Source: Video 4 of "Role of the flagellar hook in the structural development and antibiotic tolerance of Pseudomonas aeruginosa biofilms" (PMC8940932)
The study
The authors delete flgE, the gene for the flagellar hook protein, in Pseudomonas aeruginosa MPAO1, and compare the mutant with the wild type in adhesion, biofilm growth and response to antibiotics.

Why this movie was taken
It shows a biofilm of the ΔflgE mutant during antibiotic treatment; a companion movie shows the wild type. Biofilms were grown on glass in a microfluidic chamber for 40 h in M9 medium at room temperature, then given flowing M9 with 12 µg/mL gentamicin and 3 µM propidium iodide (PI), a dye that marks membrane-damaged cells and can also stain extracellular DNA. Two panels: left, fluorescence shown in orange, taken to be PI (the panel is not labelled); right, bright field, apparently of the same field. The printed clock runs from 0 to 22.9 h, with zero presumably the start of treatment; 15 frames, so about 1.6 h apart if evenly spaced. Scale bar 100 µm.

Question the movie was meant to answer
What happens to the ΔflgE biofilm and its PI signal over about a day of gentamicin flow, and where in the field?

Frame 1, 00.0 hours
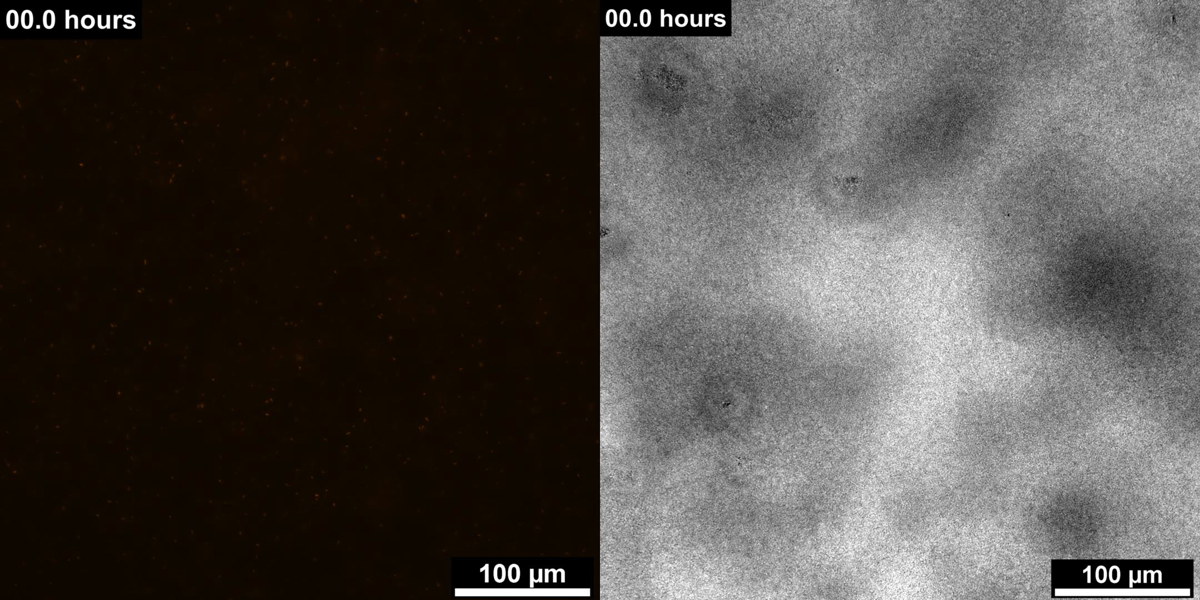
The system is a 40-hour biofilm of *P. aeruginosa* cells on glass, held together by a matrix of polysaccharide, protein and extracellular DNA. FlgE forms the hook that couples the flagellar motor to its filament. Without it, cells are known to lose swimming, so this mutant probably built its biofilm mainly by growing in place, with little redistribution by swimming. Gentamicin now has to cross the matrix, where anionic polymers can slow this cationic drug, and then enter cells by uptake that depends on membrane potential. Inside, it binds the 30S ribosome, and mistranslated proteins can damage the membrane. PI therefore reports a late consequence of the drug: a cell can stop growing or die before it stains.

At the start, nearly all the biofilm excludes PI. Only sparse specks of about cell size are labelled, scattered through the field with a few faint hazes, probably cells that died during growth or small deposits of exposed DNA. Bright field shows blurred dark patches tens of micrometres across between lighter areas, probably thick cell clusters outside the focal plane. PI is not obviously concentrated in them, so there is no sign yet of a dead core, although out-of-focus signal could be missed.

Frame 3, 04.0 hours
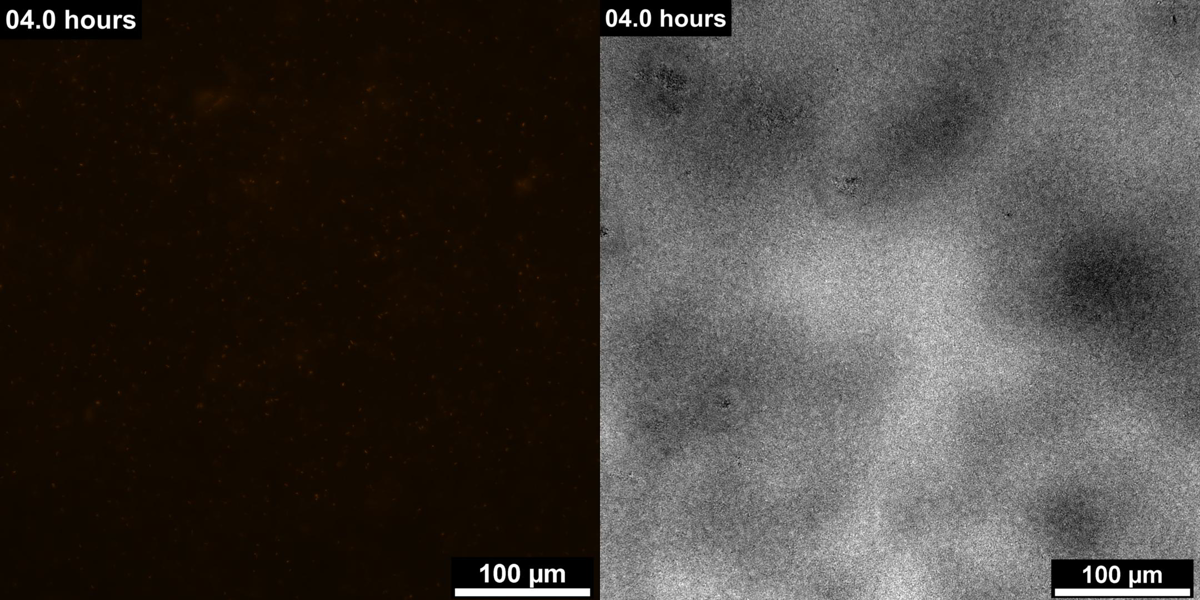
Gentamicin has flowed over the biofilm for four hours, yet most cells still exclude PI, so widespread membrane failure has not begun. That doesn't mean they are unharmed: the drug may already have blocked protein synthesis in many cells that still have intact membranes.

Two small changes are visible. The cell-sized PI specks increase by roughly 40% over the four hours, mostly in the first two, while the original ones fade; a few more cells may be losing membrane integrity, although a slight focus change could swap one set of specks for another. A few faint PI hazes, roughly 10-30 µm across, also stand out. One near the largest cluster appeared by 2 h and then held steady; another, beside an upper dark patch, strengthened up to 4 h. A fainter haze over the small granular cluster was already there at 0 h. Each is probably a small group of cells losing membrane integrity together, or DNA released by lysed cells and held in the matrix. Slow PI entry into existing DNA would look similar.

The large clusters stay in place, so the biofilm shows no visible detachment. Bright field dims in one early step, before 2 h, and then holds, which suits an illumination change better than added biomass.

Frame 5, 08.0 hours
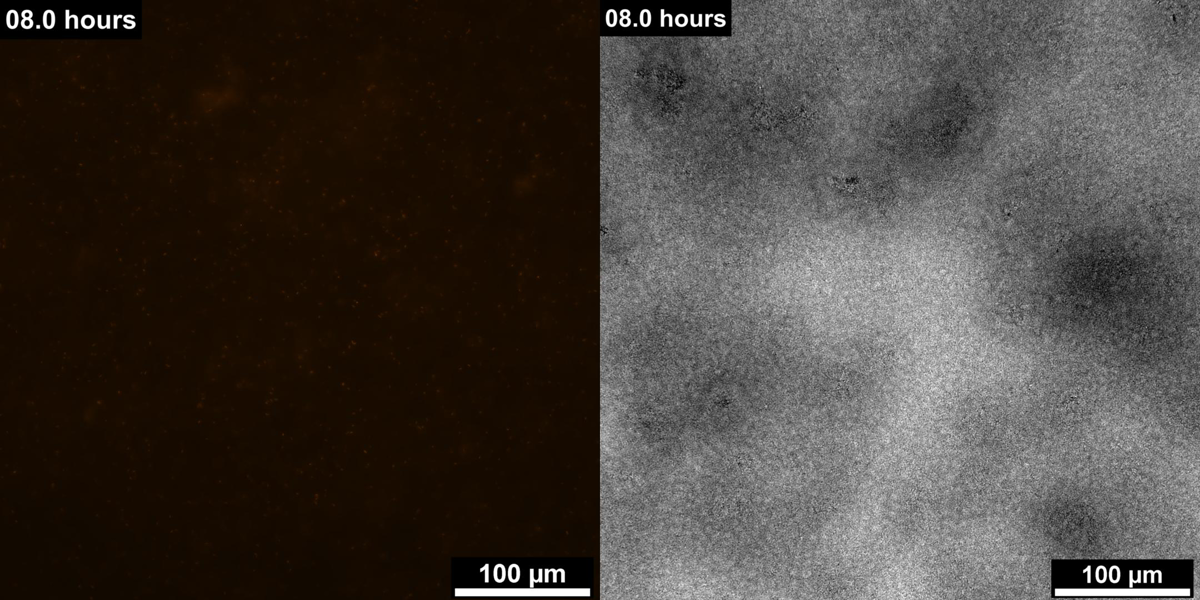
After eight hours the biofilm still has no sharply bounded zone of membrane failure, but weak PI signal is spreading. The average signal has climbed steadily since 4 h, by nearly the same amount across the field, with only a slight excess toward the middle that uneven illumination could produce. The earlier small hazes hold steady above it instead of growing outward, so damage is not visibly spreading from them. The rise probably comes from damaged cells outside the focal plane, or from matrix DNA slowly binding PI; such an even signal could also include dye in the medium, although medium already filled with dye should not keep brightening.

The cell-sized specks don't multiply and many look fainter, so the rise is not a wave of newly stained single cells in this plane. Meanwhile, the clusters hold their positions but show more granular texture, notably along the upper dark patches and beside the largest one. Cells may be packing or growing into view there, or clusters may be loosening. A small focus shift could also sharpen these grains while dimming the specks, so neither growth nor lysis can be claimed. Biomass is clearly retained under gentamicin flow.

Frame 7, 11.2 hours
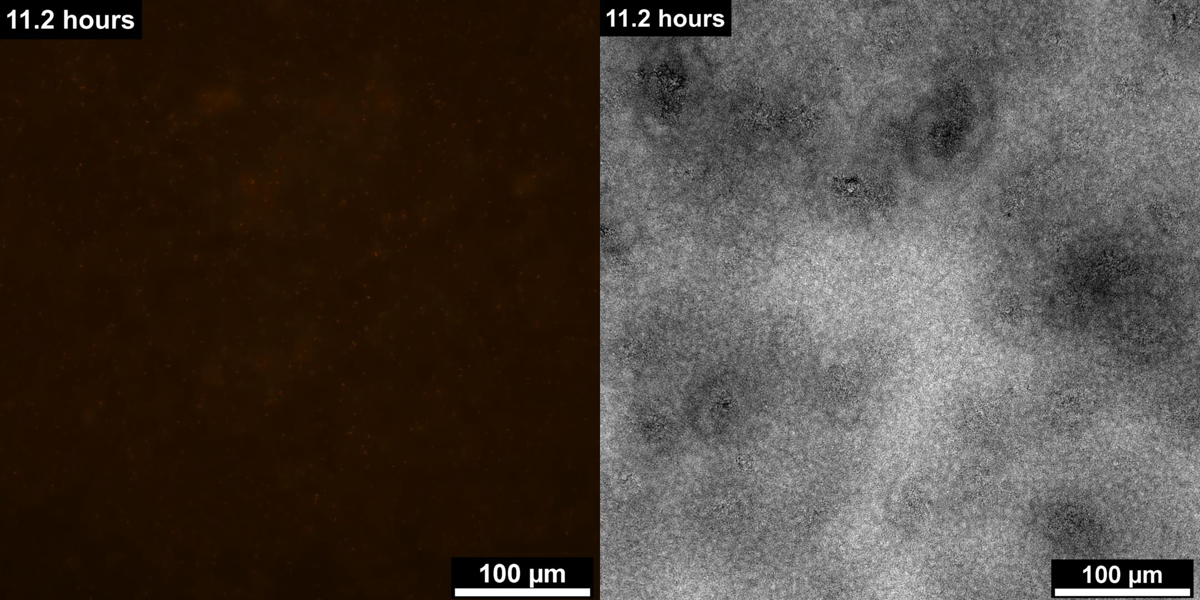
Between 8 and 11 hours the biofilm's PI signal rises across the whole field, the average gain since the start more than doubling, while most cells still show no individual staining. The rise is mostly even: local patches become less prominent against it. The haze over the small granular cluster in the upper middle, faint from the start, strengthens only slightly, as does one at the edge of the neighbouring dark patch, and a weak new one appears lower in the field near a newly granular area. Cells in these small clusters may be losing membrane integrity, or DNA may be exposed there, but the largest cluster shows no matching PI core. Cell-sized specks have become fewer, not more numerous.

A signal that keeps accelerating is hard to explain by a constant concentration of dye in the flow or by a fixed camera background. It more probably comes from PI binding in damaged cells or matrix DNA above or below the focal plane, blurred into an even glow.

Several clusters gain concentric fringes and sharper grains after 9.2 hours. They may be becoming thicker, rounder or looser, but a focus shift could do the same. All the main clusters stay attached, so gentamicin has not visibly dispersed the biofilm.

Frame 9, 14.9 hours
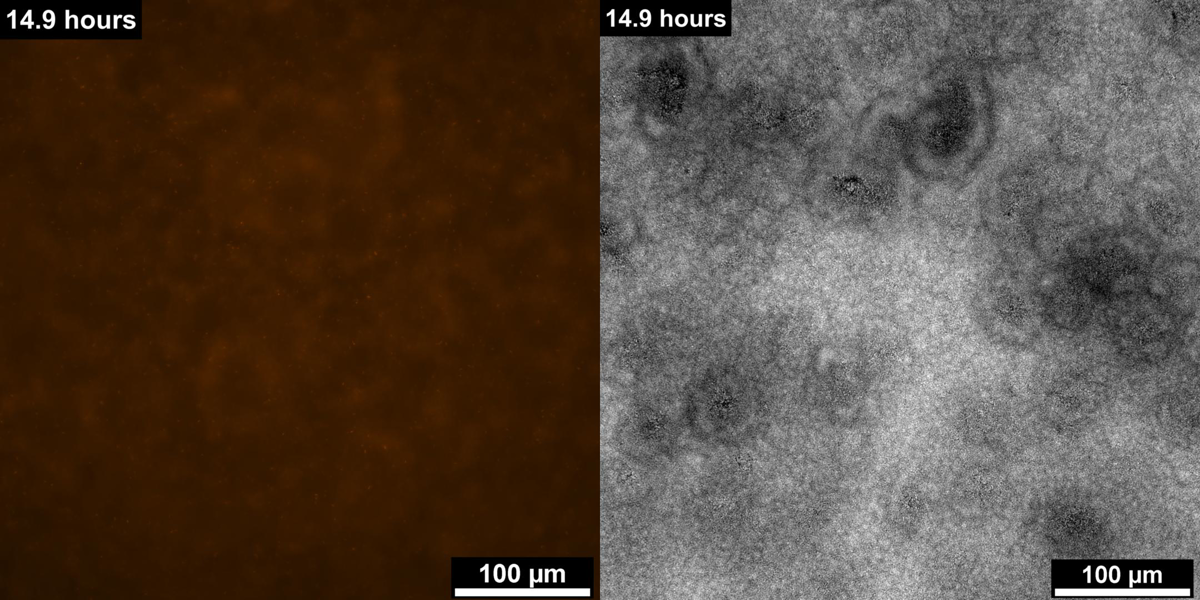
The biofilm's broad PI rise continues and now takes on structure. By 13.2 h the haze has brightened across most of the field, strongest through the middle, and by 14.9 h it is a mottled mesh with dimmer gaps tens of micrometres wide. The average gain has more than doubled again since 11.2 h, at about the pace already under way, so this is continued accumulation rather than a sudden start. Because the mesh is fixed in place and partly follows cluster outlines, free dye in the flow cannot explain all of the rise.

Cell-sized specks still don't multiply, so the signal probably comes from many damaged cells, or released DNA in the matrix, outside the focal plane. Gentamicin may now be causing widespread late membrane failure, but the frames cannot separate this from dye binding DNA. Rim staining begins here: a faint arc lies around a granular cluster below centre, and weaker bands border the lobes of the largest cluster, which still has no PI core.

That cluster now shows rounded lobes with clearer outlines, possibly from swelling, loosening or refocusing. All the main clusters remain attached, so cell damage is not yet removing biomass.

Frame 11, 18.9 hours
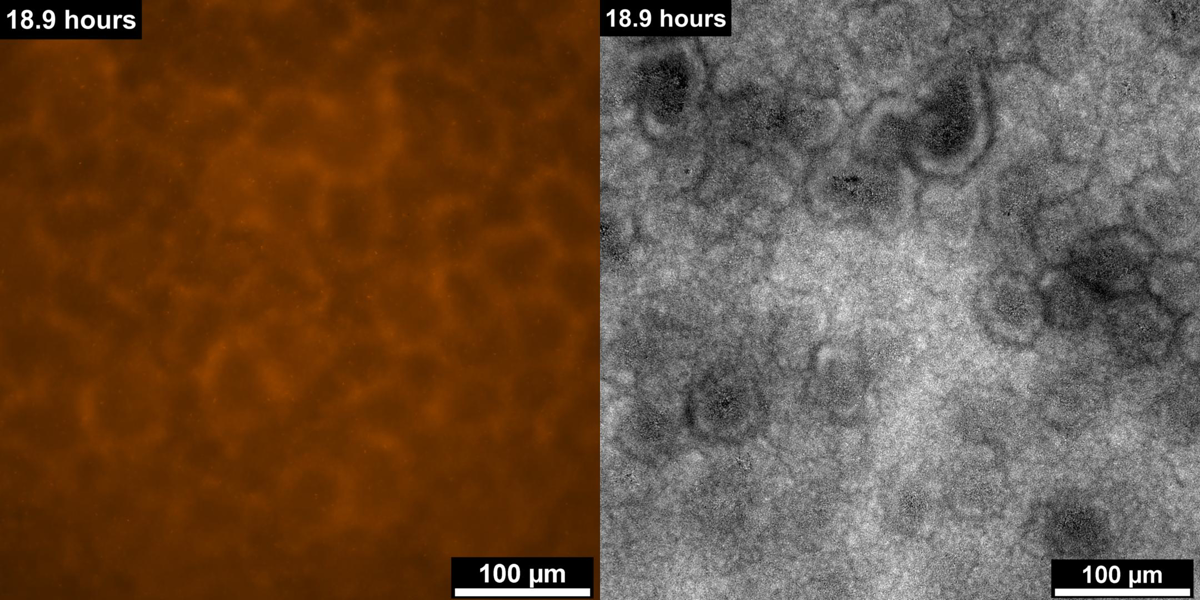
The biofilm's PI gain doubles again between 14.9 and 18.9 h, and its pattern sharpens: the mottled mesh brightens by 16.9 h, and by 18.9 h it has become joined rims around dimmer areas, mostly 30-50 µm across. Several rims match cluster outlines. The arc below centre has become a partial ring, the granular cluster to its left has gained a ring, and the bands along and between the lobes of the largest cluster are now distinct.

Membrane damage or exposed DNA is therefore probably greatest at cluster margins, at least in this view. In other *P. aeruginosa* biofilms, tobramycin, a related drug, is held up at the periphery by the charged matrix (PMC9253323) and kills the oxygen-supplied outer cells while hypoxic interiors tolerate it (PMC6156191). Exposed DNA alone would not predict this pattern everywhere: in untreated PAO1 microcolonies, dead cells and extracellular DNA have been found concentrated in the interior (PMC2654510). Limited PI entry could also leave interiors dim, so these cells need not be alive.

The lobes of the largest cluster, outlined by 16.9 h, sharpen further by 18.9 h. Swelling or loosening could do this, as could refocusing. The clusters remain attached.

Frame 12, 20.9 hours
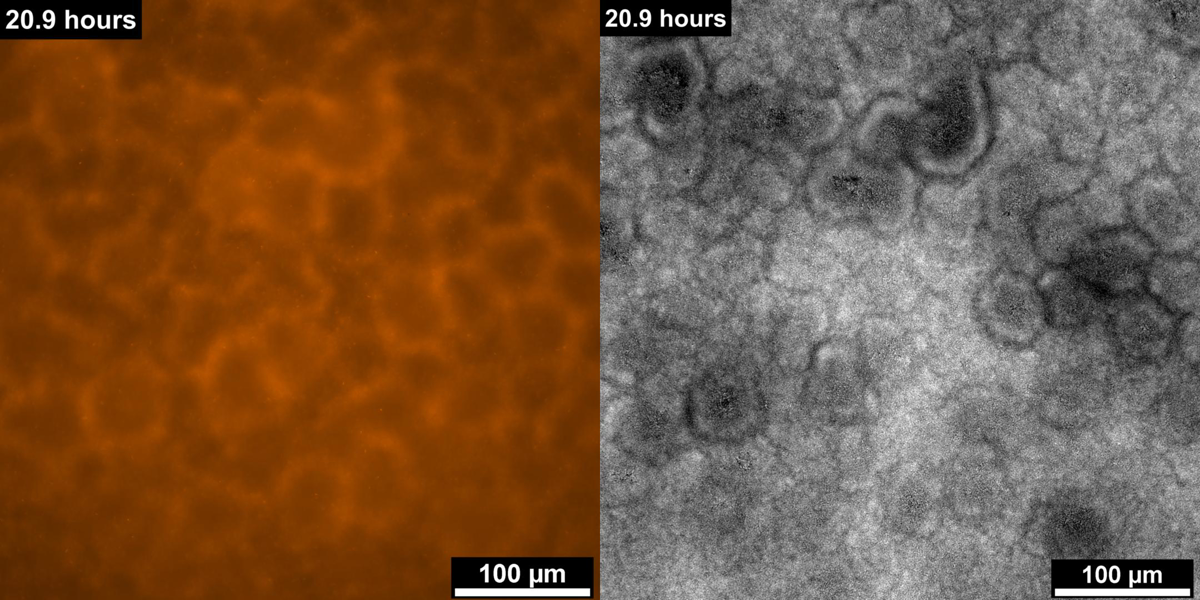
The biofilm keeps accumulating PI, mainly by intensifying the pattern it already had. Rims and dimmer interiors brighten almost in proportion, so the contrast between them barely changes and no front visibly sweeps inward. Fixed positions suggest that stained cells or DNA are held in the matrix, with damage or dye binding continuing at the margins and, more weakly, within or above the interiors. In widefield imaging, a stained shell around a cluster would also look like a rim.

The emphasis on margins needs a limit: the small granular cluster in the upper middle and its dark neighbour carry haze across much of their area. Damage or exposed DNA may extend through or over these clusters, whereas the lobes of the largest cluster still look rimmed.

The clusters stay attached and do not shift, but their borders keep emerging in bright field at about the same pace as before: outlines darken around existing lobes, and fine boundaries spread through areas that had looked featureless, increasingly coinciding with PI rims. The biofilm is probably dividing more visibly into rounded compartments through swelling, loosening or compaction, although slow refocusing remains possible. Dim interiors may hold tolerant cells, but lack of PI alone cannot show survival.

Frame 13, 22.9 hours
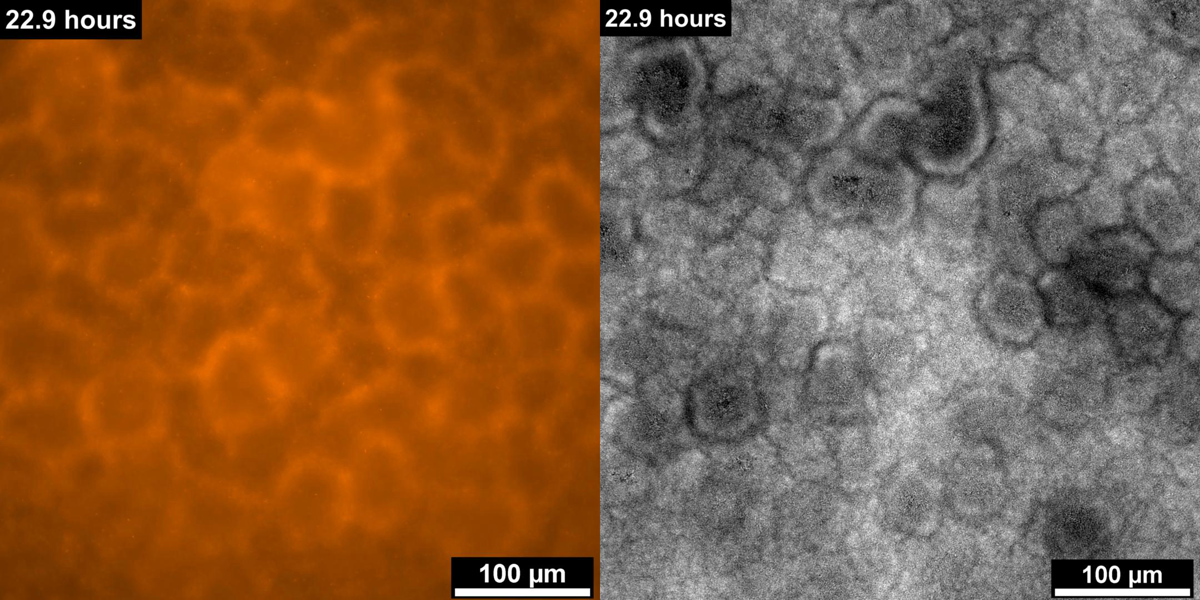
The biofilm is still accumulating PI at the end of the movie, with no plateau, so membrane failure or dye binding to exposed DNA is incomplete after almost 23 hours of gentamicin. The absolute rise is the fastest yet, although the proportional rise is slowing: the gain now takes about five hours to double, against about three around midway. The pattern strengthens in place. Interiors of the cluster below centre and the one beside the largest cluster brighten slightly more, in proportion, than their rims, and the upper-middle pair has stained further across its area. Dye and damage may be reaching deeper cells, although a thickening stained shell or out-of-focus glow would look similar.

The largest cluster's lobes remain dimmer than their margins. Dim areas need not all be dense interiors: the one just below the upper-middle pair is pale in bright field but has its own border, so it may be a thinner compartment or a gap walled by stained biomass.

Bright-field borders continue to sharpen and extend, and the main clusters stay attached. The mutant biofilm thus shows late, uneven PI labelling and increasingly outlined compartments without visible dispersal; survival, and any effect of losing FlgE, need viability counts and the wild-type movie.

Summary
This 40-hour ΔflgE biofilm is a set of matrix-held cell clusters. Gentamicin must reach the cells, enter them and disrupt translation. PI reports only later membrane failure, or DNA already exposed in the matrix.

At 0 h nearly all the biofilm excluded PI apart from sparse, cell-sized specks and faint hazes. Specks increased modestly and a few hazes strengthened by 4 h; the specks then faded. From then on PI rose across the whole field in a smooth acceleration, the gain since the start doubling about every three hours through the middle of the movie. It was fairly even up to 11.2 h, formed a mottled mesh with the first rims by 14.9 h and joined rims by 18.9 h. It was still rising at 22.9 h, with rims and interiors brightening nearly in proportion. The specks never multiplied to match, so most signal probably came from out-of-focus damaged cells or matrix DNA.

Meanwhile, cluster borders emerged in bright field from about 8 h to the end, increasingly coinciding with PI rims, through growth, swelling, loosening or refocusing. The main clusters stayed attached throughout, so PI labelling proceeded without visible dispersal.

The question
Partly answered. Under gentamicin the ΔflgE biofilm keeps its main clusters while PI climbs continuously: about 5% of the final rise by 8 h, a quarter by 14.6 h and half by 18 h, with no plateau.

PI is uneven late on: it is strongest around many cluster margins and across the upper-middle pair, and weaker inside the largest cluster's lobes (18.9-22.9 h). Some dim areas may simply hold little biomass.

In the companion wild-type movie, PI rises earlier, reaching half its final rise at about 15 h and then climbing almost linearly. Wild-type signal is a dense field of cell-sized specks, with dense patches stained throughout and no ring network. This fits slower or deeper-lying labelling in the mutant, but it is one field each, with different starting structure and unknown display scaling.

The movie cannot separate dead cells from stained DNA, resolve depth or show whether unstained cells survive. Nor does PI staining prove death: in *E. coli* and *Staphylococcus epidermidis* biofilms, many PI-positive cells were active because extracellular nucleic acids bound the dye (PMC6482146). Without an untreated control, the rise cannot be attributed to gentamicin, or the difference to FlgE loss.

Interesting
1. PI accelerates smoothly from the first hours, with no sharp onset. Cells may accumulate damage before membranes fail, or DNA release and dye binding may be slow. The smooth course is clear; its cause is uncertain. An untreated PI control, DNase and timed viability counts would help.

2. Neighbouring clusters respond differently: the upper-middle pair stains across its area, the largest cluster's lobes stay rimmed, and the dark lower-right cluster has only a partial arc at 22.9 h. Local drug access, metabolism or matrix could differ; in other *P. aeruginosa* aggregates, tobramycin kills the oxic periphery and spares hypoxic interiors (PMC6156191). I am moderately sure of the pattern, but depth and focus could contribute. Confocal stacks with labelled gentamicin, a DNA-specific extracellular stain and a growth reporter would test this.

3. Rounded, bordered compartments keep emerging up to 22.9 h, some in areas that looked pale or featureless at 0 h, and their borders match PI rims better and better. Cells may have kept growing early under the drug, or clusters may have swollen or separated; the match is clear, but confidence in the cause is low because refocusing could sharpen both. Focus-locked volume measurements using constitutive fluorescence, with and without gentamicin, would decide.

